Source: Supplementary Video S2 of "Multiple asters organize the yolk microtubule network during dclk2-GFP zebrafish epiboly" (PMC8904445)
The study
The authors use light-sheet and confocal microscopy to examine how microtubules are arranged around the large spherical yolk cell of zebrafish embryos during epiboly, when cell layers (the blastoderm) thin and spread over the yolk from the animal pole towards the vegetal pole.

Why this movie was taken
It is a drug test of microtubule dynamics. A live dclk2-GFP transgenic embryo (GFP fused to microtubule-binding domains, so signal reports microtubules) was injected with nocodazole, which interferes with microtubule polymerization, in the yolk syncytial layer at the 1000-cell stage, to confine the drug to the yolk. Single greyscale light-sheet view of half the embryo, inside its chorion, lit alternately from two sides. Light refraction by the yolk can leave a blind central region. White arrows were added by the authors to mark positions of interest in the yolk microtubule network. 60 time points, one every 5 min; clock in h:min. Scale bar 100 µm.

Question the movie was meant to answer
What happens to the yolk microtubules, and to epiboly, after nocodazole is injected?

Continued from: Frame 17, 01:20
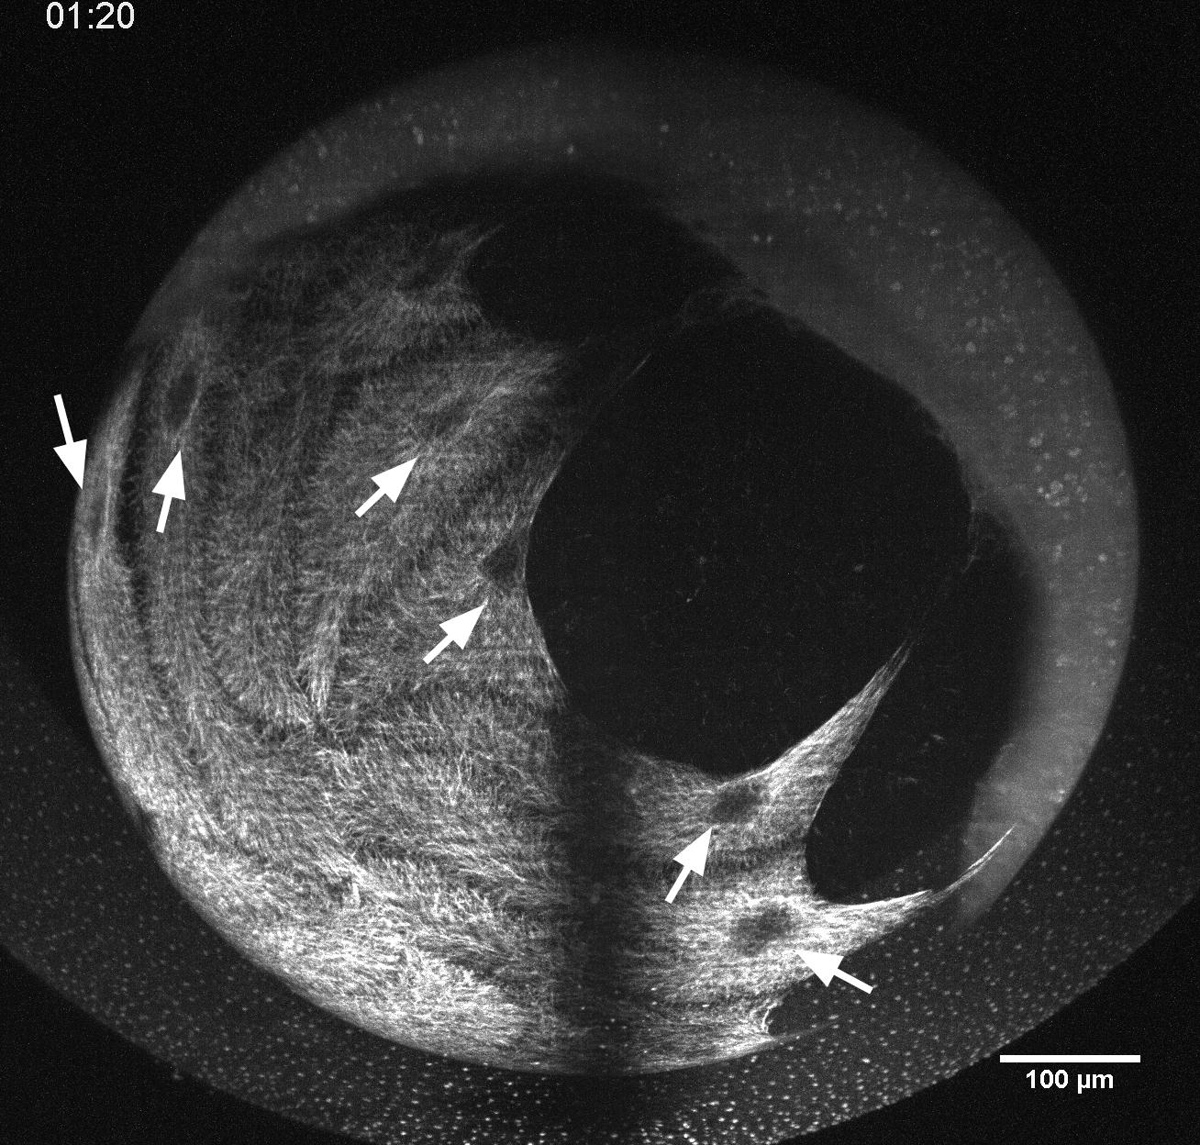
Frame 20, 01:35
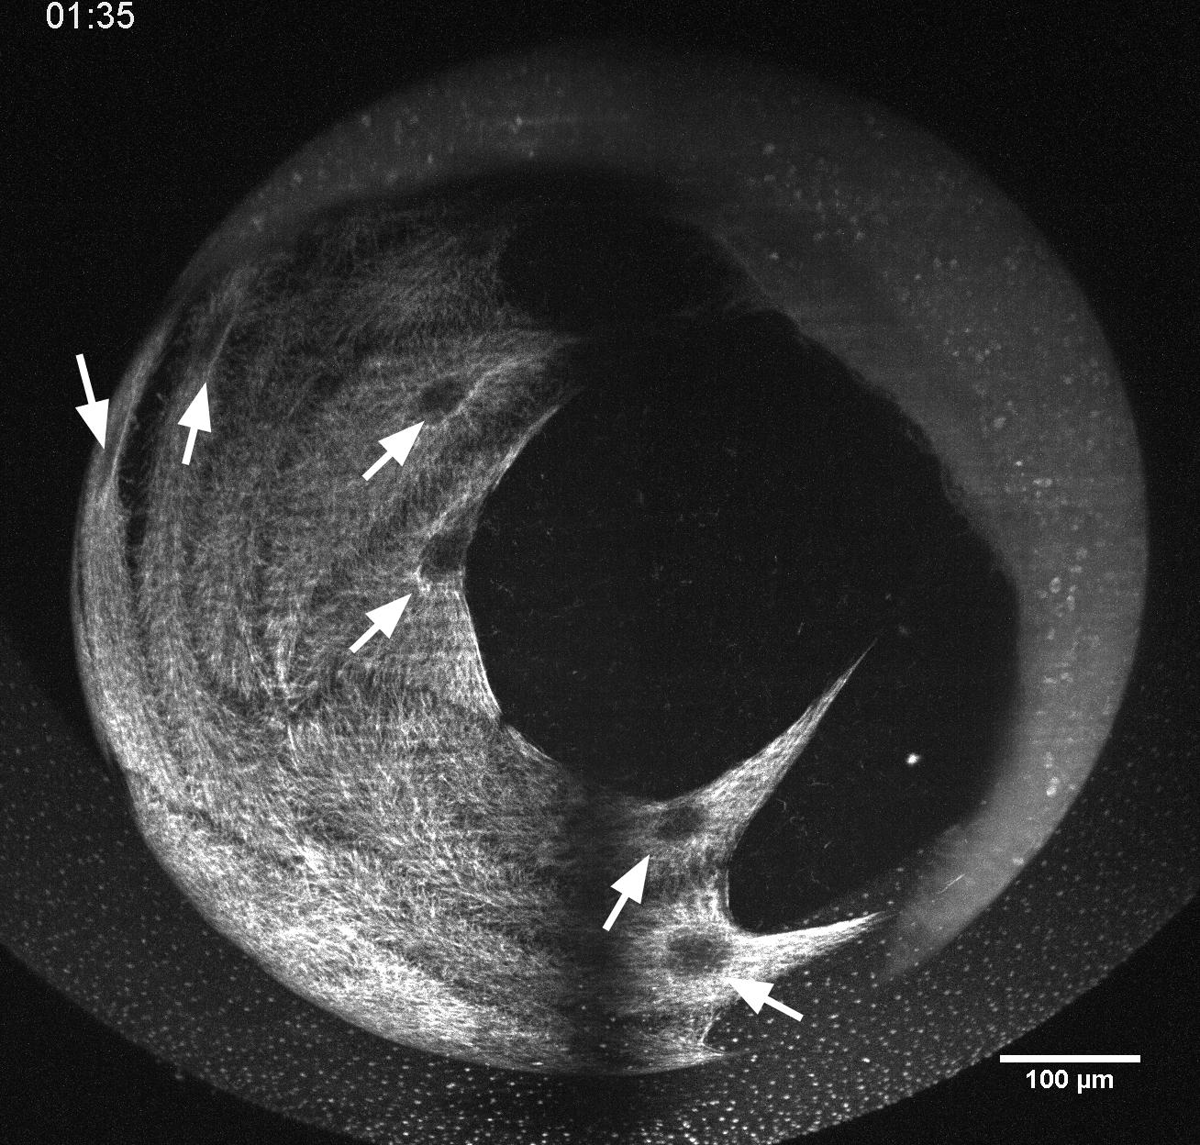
The yolk array is losing most of its remaining visible connections to the margin. The tapered bundle near the vegetal limb still reached the margin as a thread at 01:25; by 01:30 its bright part ended in a straight pointed tip, with a short fragment in line beside the blastoderm. A link too faint to see against the blastoderm may remain. The fine thread beside the central gap has also disappeared, leaving only haze between the openings. Again the stubs thin without curling or recoiling far, favouring gradual microtubule loss within cortex that still holds them.

The opposite rim of the largest gap is now a straight band of edge-parallel filaments, with a bright focus beside the adjoining aster centre. Its clearer exit from the refraction stripe contributes, but alignment probably reflects sustained tension.

The newest aster again shows a filament-edged centre, about 30 µm across. The vegetal aster centres have sharper rims but grew little.

Margin and yolk landmarks mostly moved together. Allowing for tilt, the margin now encircles the yolk at about two-thirds of the animal–vegetal axis or slightly beyond, so epiboly has continued since the start despite the damaged array.

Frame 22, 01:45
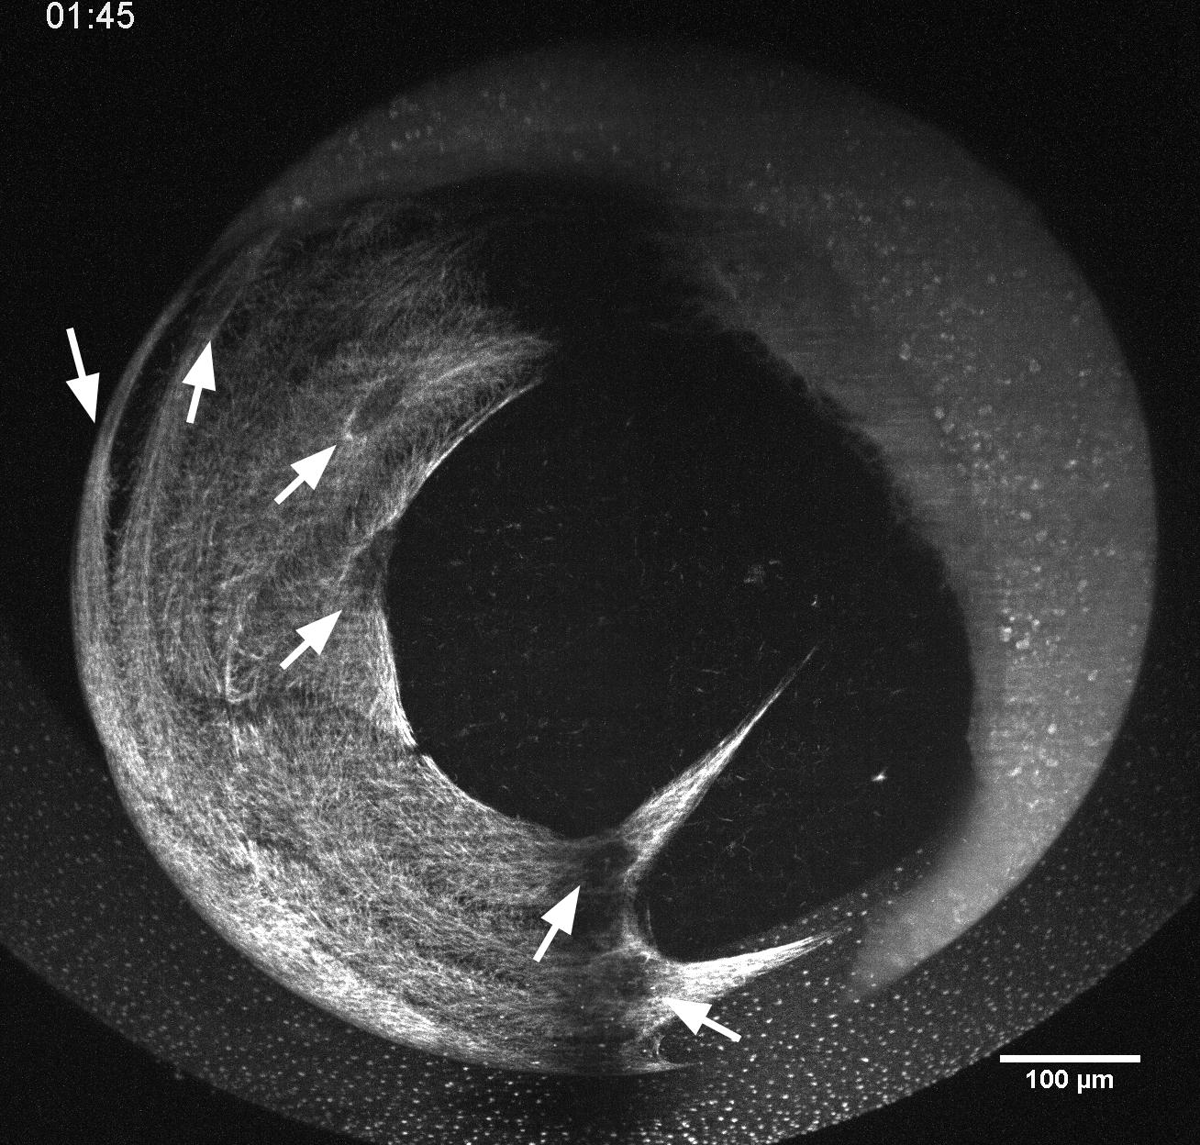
The largest gap and the central gap have merged into one microtubule-poor expanse, as the haze between them is gone and the separating ends of the meshwork taper and fray. From the near rim to the margin the gap widened from about 390 to 415 µm, though rotation contributes. Its far-flank remnant thinned along its length; its base has entered the refraction stripe, which hides part of it. The remnant still ends in a straight point, again favouring filament loss within supporting cortex over recoil.

The small aster centre adjoining the gap became a hazy notch in the rim, its bright focus dispersing, while edge-parallel filaments now line more of the vegetal rim; this aster is probably being absorbed into the edge. The newest aster's centre elongated and gained a bright focus at one end. Short, isolated filaments remain in the cleared cortex. They may be fragments or sporadic growth; similar ones lie in filament-poor cortex of an untreated embryo (Video S7), so they need not be drug remnants.

The margin and yolk landmarks shifted together, and the margin's tilt-corrected level did not measurably change.

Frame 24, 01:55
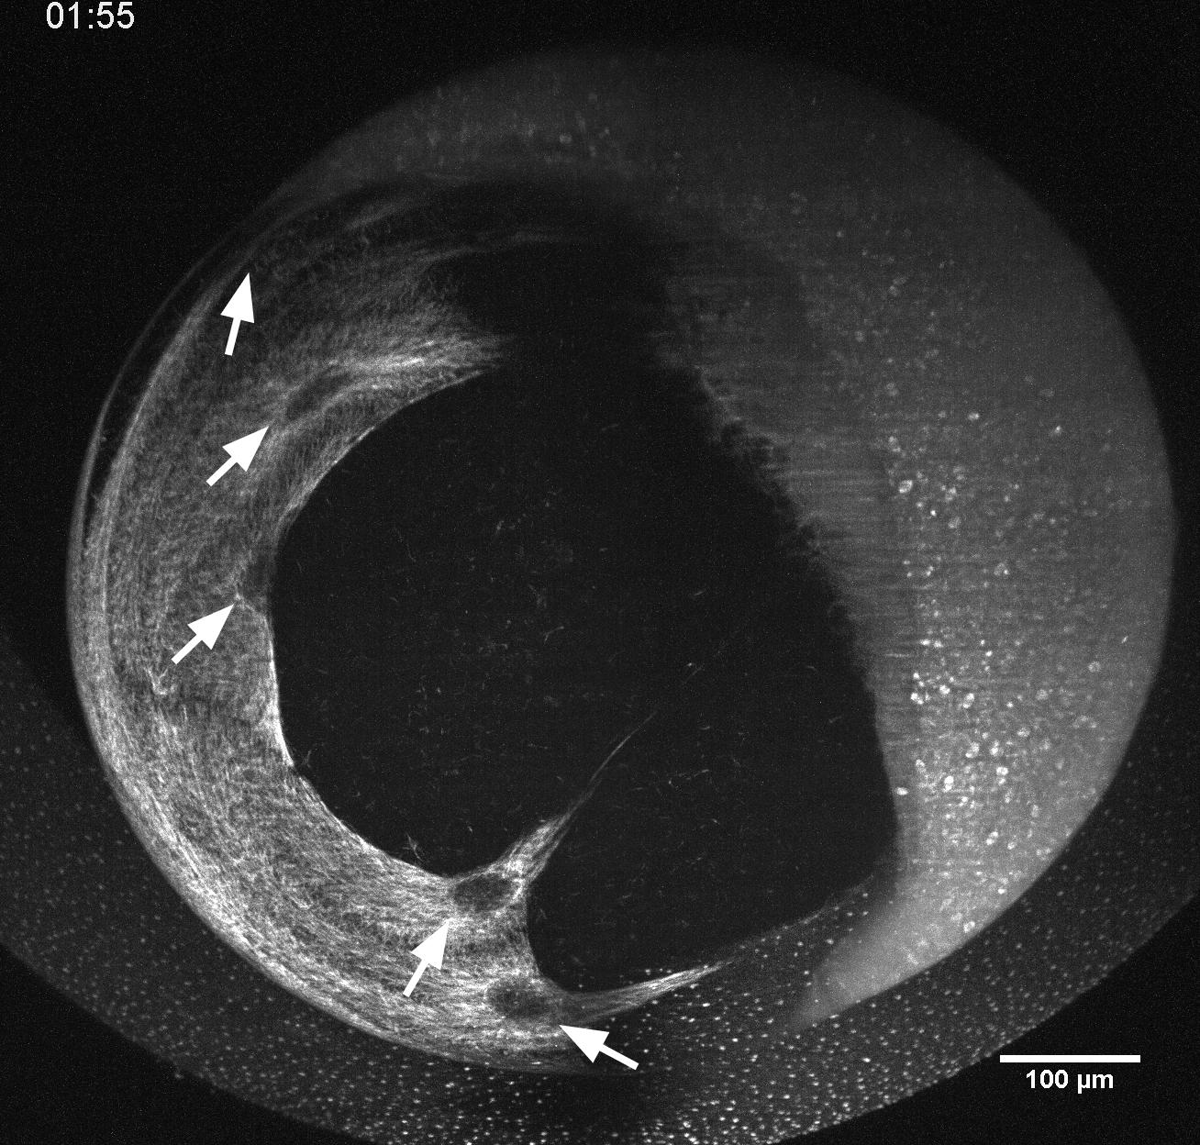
The yolk array's straps are losing microtubules from their margin-facing ends, while their bases hold. The far-flank strap's outer half thinned to a wavering thread that continues faintly toward the margin, and its dense part now ends much nearer the meshwork. The bundle near the vegetal limb also narrowed, and its bright part drew further from the margin. Progressive loss without abrupt recoil again favours depolymerization, with the waviness perhaps reflecting falling tension.

Rotation has carried both bases out of the refraction stripe, revealing the two arrowed vegetal asters again as oval, filament-poor centres about 45 µm long, bordered by microtubules. Microtubules curving around them fit an aster's emptied centre, as seen in untreated embryos of this line, and neither has torn open.

The largest gap barely widened (about 415 to 425 µm). Yolk landmarks and margin swung vegetalward together, and the cleared belt did not narrow, so this motion is not evidence of epiboly.

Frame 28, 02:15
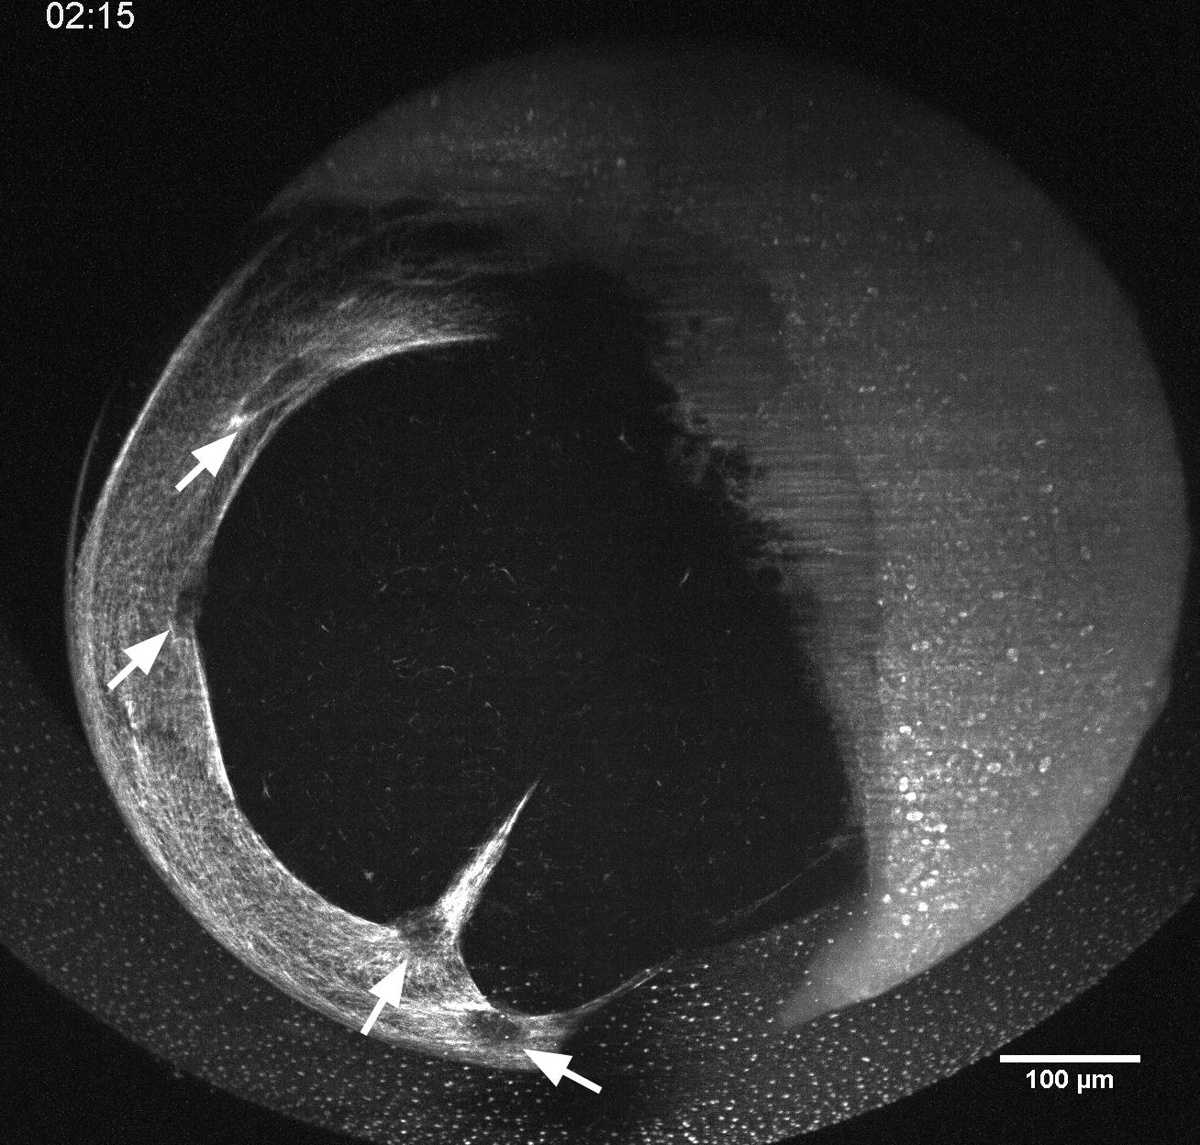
The yolk network is now compacting at its free edges as well as losing polymer. The far-flank strap lost its outer thread between 01:55 and 02:05, then its tip largely held position, while the remaining stub became shorter, denser and brighter. Simple depolymerization should have dimmed the stub, so I now think surviving microtubules are also being gathered together, perhaps by contracting cortex. The largest gap's near rim likewise became a straighter, brighter band, and the arrowed aster near its far end narrowed to a slit with filaments converging on a bright focus, partly as it turned toward the limb. Bright edge bundles also form late in an untreated embryo of this line (Video S3), so compaction need not be a drug effect.

The aster centre at the strap's base lost its crisp outline and now abuts the gap, but has not clearly torn open. Near the vegetal limb, a faint, broken strand still runs to the margin, so one weak link remains.

Short, curved filaments persist in the cleared cortex. The rim shifted vegetalward farther than the margin, widening the gap to roughly 440 µm; rotation contributes, and this does not show epiboly progressing.

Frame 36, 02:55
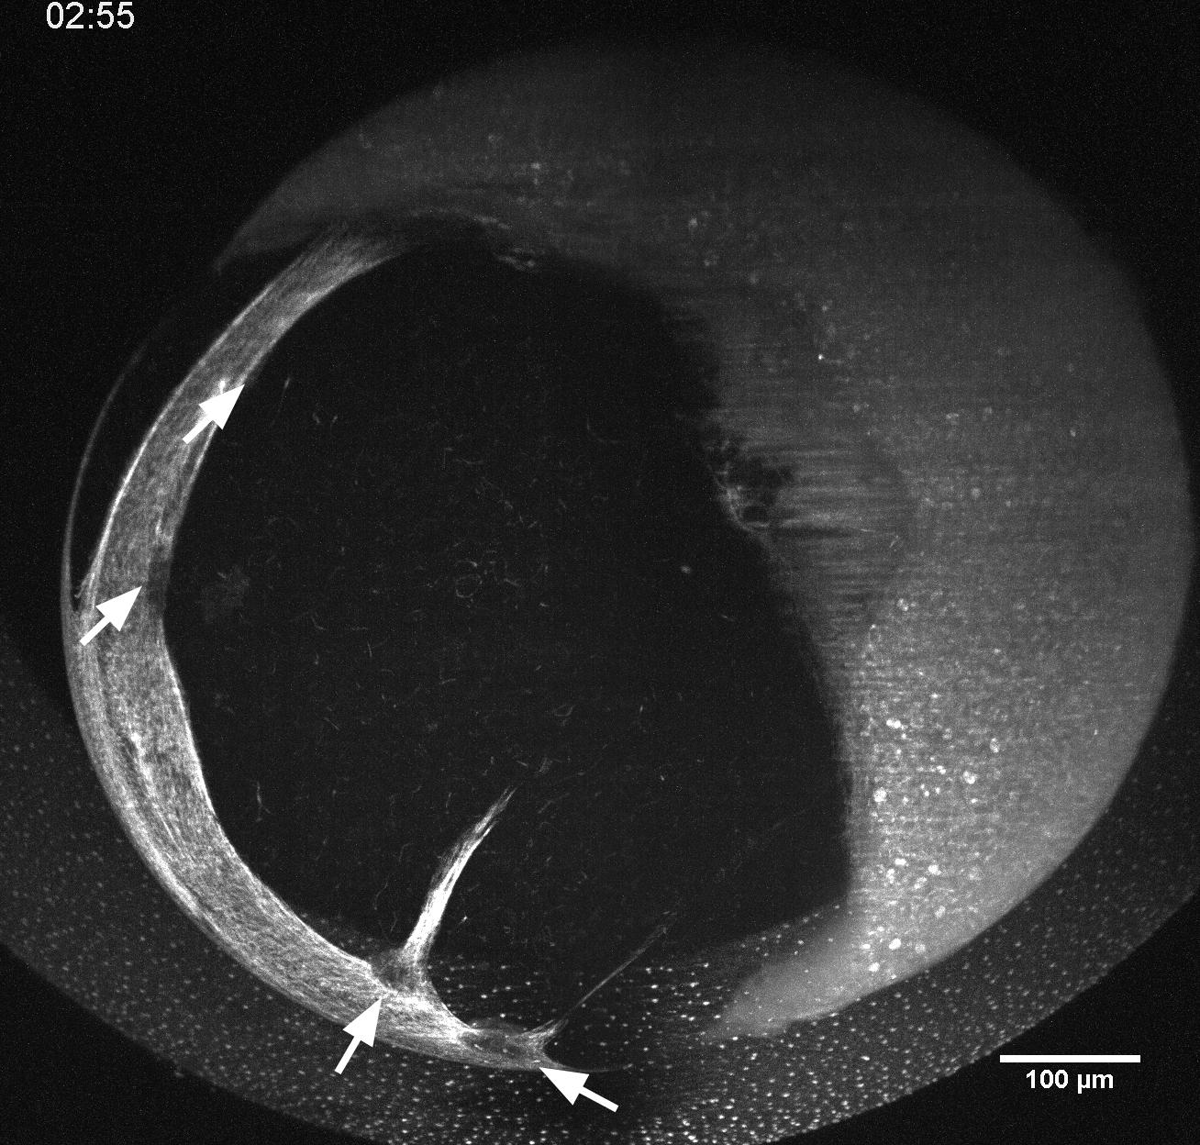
The surviving yolk array is being reduced to a ribbon with microtubule-poor cortex on both sides. On the near limb it narrowed from about 90 to 65 µm, while a dark opening spread behind its outer edge; rotation probably exposes some of this. Toward the margin, its loose strands vanished and it now tapers. Bright filaments line both edges, consistent with compaction under tension as well as polymer loss. The arrowed asters along the ribbon have lost their round form and are hard to tell from its edges.

The far-flank stub did not keep shortening, contrary to the trend I described at 02:15: it became slimmer and curved, with a fraying tip, so it is probably not a taut cord. The broken strand near the vegetal limb no longer clearly reaches the margin. Short filaments persist in cleared cortex.

The blastoderm edge moved vegetalward about 50 µm along both limbs, closing on nearby yolk landmarks, although the facing margin did not advance. Allowing for tilt, the margin's level rose from about 70% to 75% of the animal–vegetal axis, so epiboly is probably progressing unevenly around the embryo.

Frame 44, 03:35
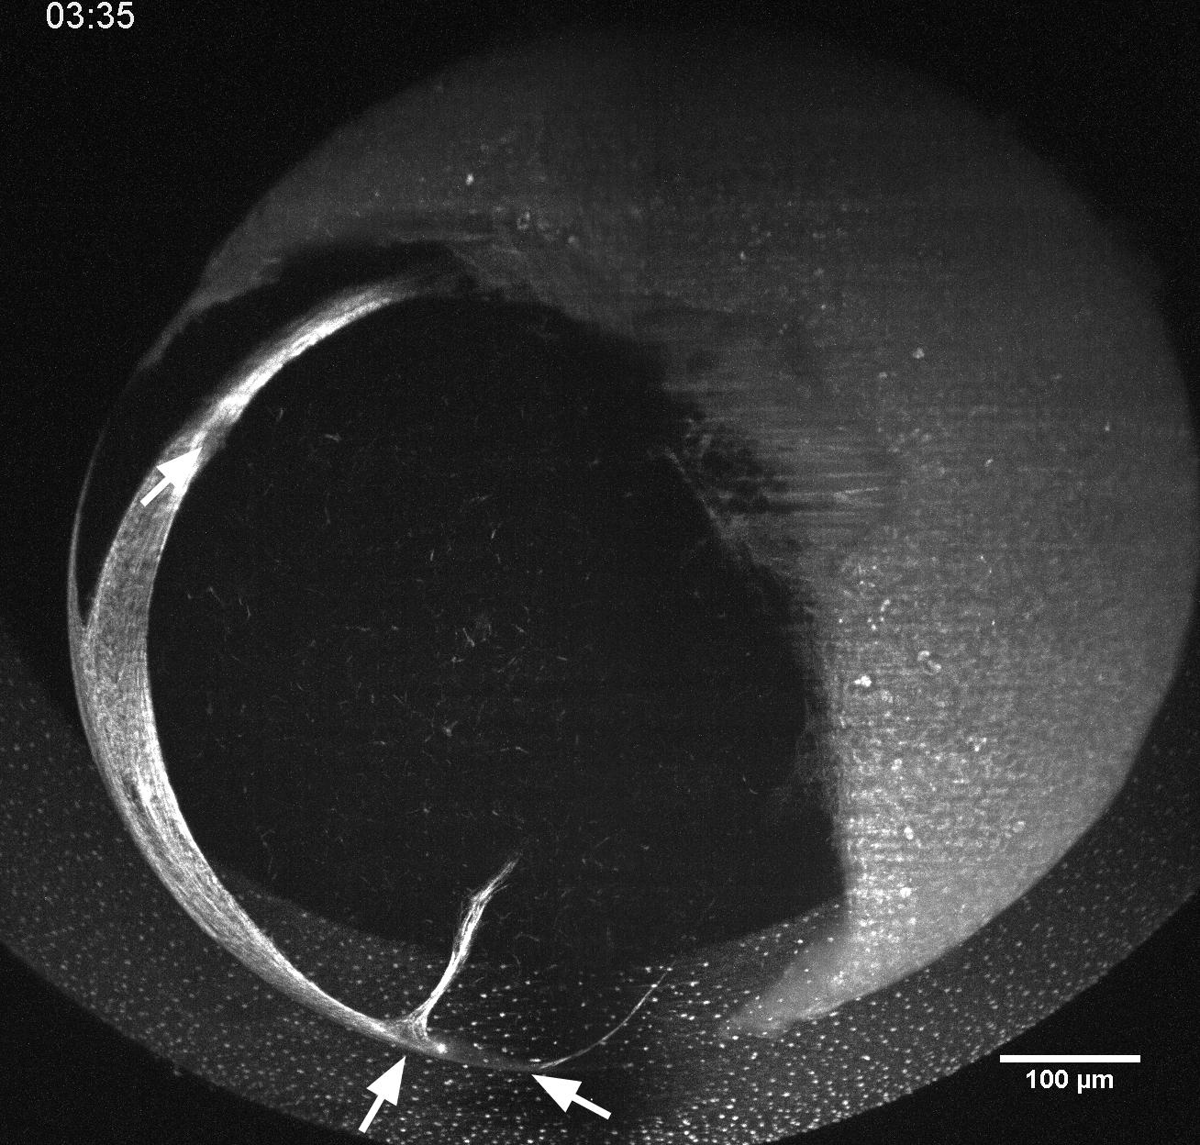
The surviving yolk array is condensing into a thinner, denser ribbon. Near the margin it narrowed from about 50 to 25 µm and brightened, while the dark space behind its outer edge widened. Elsewhere its narrowing is partly foreshortening as it turns over the limb, but brightening and parallel filaments where it faces us fit compaction of remaining microtubules better than depolymerization alone. The aster arrowed on its inner edge at 02:55 is no longer distinguishable.

The far-flank stub first straightened and appeared to lengthen, to about 175 µm by 03:20, then shortened to about 135 µm and kinked near its frayed tip within 15 minutes. Kinking suggests slack or local compression, so it is probably not continuously under tension. The aster centre at its base narrowed into a splayed foot, partly through rotation. The vegetal strand also became curved. Short filaments persist across the cleared cortex.

The blastoderm extended roughly 80 µm along the animal-side limb and closed on the ribbon's fork, but did not advance at the opposite limb, and the facing margin gained only about 15–20 µm. Part of the asymmetry is turning. Allowing for tilt, the margin now encircles the yolk at roughly 78% of its axis, so epiboly has probably continued modestly.

